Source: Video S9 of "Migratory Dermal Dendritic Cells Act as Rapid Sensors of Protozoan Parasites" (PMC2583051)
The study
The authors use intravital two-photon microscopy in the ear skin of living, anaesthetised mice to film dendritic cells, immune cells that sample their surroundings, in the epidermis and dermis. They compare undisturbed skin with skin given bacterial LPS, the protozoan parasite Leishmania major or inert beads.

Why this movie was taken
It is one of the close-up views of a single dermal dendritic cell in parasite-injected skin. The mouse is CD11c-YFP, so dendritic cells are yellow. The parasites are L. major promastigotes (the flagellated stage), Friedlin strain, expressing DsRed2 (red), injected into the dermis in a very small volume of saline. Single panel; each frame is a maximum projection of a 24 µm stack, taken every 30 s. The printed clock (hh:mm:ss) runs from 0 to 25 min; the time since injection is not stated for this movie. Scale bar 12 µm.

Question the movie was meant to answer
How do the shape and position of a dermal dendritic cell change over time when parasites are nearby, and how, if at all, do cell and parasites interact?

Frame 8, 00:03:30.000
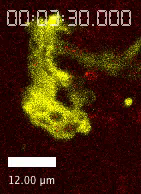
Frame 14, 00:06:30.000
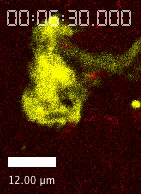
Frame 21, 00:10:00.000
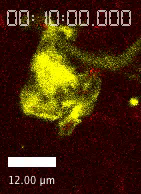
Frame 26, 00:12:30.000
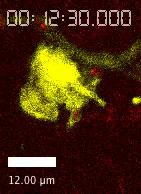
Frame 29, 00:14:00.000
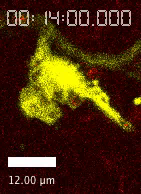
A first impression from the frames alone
The 'central phagosome' may be a fixed DsRed2 object that the cell body moved onto. Seen: a DsRed2-tinged speck sits at the short process's tip in frames 2-3, and less clearly in frames 6-8. Another appears at the shoulder in frames 18-19, and another in the central pocket in frames 35-41 and 48-51. By eye in the unmoving close-up, all lie within about 1 µm of one place in the tissue, although the cell rebuilds itself around that place. The pocket alone stays within roughly 0.5 µm over 8 min. The notes treat these as unrelated or possibly transported cargo. Inference: the cell touched a matrix-held parasite or fragment early, then gathered its cytoplasm around it, so the cell moved to the prey. Alternatives are an extracellular object above or below the cell, or a vacuole parked near the cell centre. The saturated YFP display can hide DsRed2 in the intervening frames, so identity is not proven.

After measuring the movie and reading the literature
Immune cell gathers over a nearly still speck
In one filmed skin immune cell, a tiny red speck near the tip of a short arm at the start and a red spot inside the bright body at the end lie in almost the same place, but the flat movie cannot show whether they are one object or whether the cell moved its body there because of it.

Three things this claim needs cannot be had from the published file: sight of the speck between 10:00 and 16:30, its depth, and proof that the red is a parasite. YFP is saturated in that gap, and artificial spots inserted there vanish too. What follows concerns one cell.

The paper shows this cell pulling in a parasite on a long pseudopod. The first reader saw a second, smaller red spot that seems to stay put while the cell rearranges. The coincidence in position is real. A red speck about 1 µm across lies within 1.5 µm of one place in 27 of the 32 frames where it could be seen: at a short process's tip, later at the shoulder, finally in a pocket in the bright mass. Early and late mean positions differ by about 0.6 µm.

That count alone proves little, because 3.8% of distant places in the cell do as well. A tighter test, requiring recurrence in the early and both late windows, picks out this place alone in 6 of 8 settings; at the lowest threshold one or two other places also pass. The strong detections exceed pixels matched for brightness and edge steepness.

Meanwhile the brightest part of the cell moved about 11 µm, although the whole-cell centroid returned close to its start: cytoplasm was redistributed, but the cell did not travel. The pocket does not hold the pseudopod's parasite, which was still 10.8 µm away when the pocket speck appeared. The paper's circle at 2h24 lies at the pseudopod base and leaves the pocket unmarked.

Some measurements go against a matrix-fixed object. In the first 11 frames the speck follows the process edge (r = 0.92), and the large parasite drifts about 1.9 µm while the speck drifts about 0.6 µm. 'Nearly still' is supported; 'fixed' is not.

Is it inside? In the beads-only movie, an outside bead looks intracellular until the cell withdraws. That bead left no clear dip in YFP in its first 3 frames, whereas the late pocket dips in 11 of 11. This favours a vacuole or hole late on, but says nothing about the early frames.

I give about 0.55 to one nearly still object and 0.18 to the full reading of a body gathered around touched prey. Bodies moving to prey are known in microglia and cultured macrophages. The cause is untested, and none of the three other movies viewed repeats it. The raw red stack in z would decide.

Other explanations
Shares overlap, since 1 and 2 also involve one object.
1. Extracellular speck above or below the cell (about 0.25). For: the S11 bead looked orange under YFP, then bare; z spacing 2-5 µm. Against: deep YFP dip in 11 of 11 late frames, absent over the bead in f1-3.
2. Taken up early at the tip and held by an anchored cell (about 0.3). For: rides the process edge in f1-11, r = 0.92. Against: stays near x = 67-70 as the edge goes from 72 to 80 (f13-17), though detection is weak in f14-16.
3. Different specks early and late, for example a vacuole parked at the cell centre (about 0.4). For: 7 min blind gap; f47 position; 3.8% of distant places match on the loose count; extra clusters at threshold 8; other mobile vacuoles. Against: one shared cluster in 6 of 8 settings.
4. Noise or edge tint (about 0.05 for the strong frames): against, matched controls. It may explain weak frames.
5. Cargo from the pseudopod (<0.05): wrong time and place.

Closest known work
Nearest, PMC9674339 (passages read): zebrafish microglia form phagosomes at branch tips and carry them to the body, or directly at the body; with microtubules disrupted they migrate to the target. Same: body and target can meet either way. Differs: cell, prey, resolved engulfment. Left as possibly new: both directions in one dermal dendritic cell with L. major, unproven.
PMC13117700 (passages): macrophage centre moves to a held opsonised microneedle during engulfment; culture, large target.
PMC4553390 (passages): microglia migrate to an ablated neuron and ingest debris.
PMC12402336 (passages): pseudopod tips capture bacteria and carry them to the body; opposite direction.
PMC2583051 (source, opened): same cell; reports prey drawn in.
PMC7660907, PMC3280984 (not opened; openings only): L. major uptake in skin.

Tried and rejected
Cargo delivered by the pseudopod: rejected by timing and distance. Edge tint for strong frames: rejected by matched pixels. Continuity in f21-34: cannot be tested. Counting detections as proof: dropped, because 3.8% of distant places score as high. Strict fixity: not supported. Background-texture drift correction: unusable, correlation about 0.25. Automatic tip track in a check jumps to other spots in f28 and f38-41; only f35 and f37 are relied on, both checked in checks.

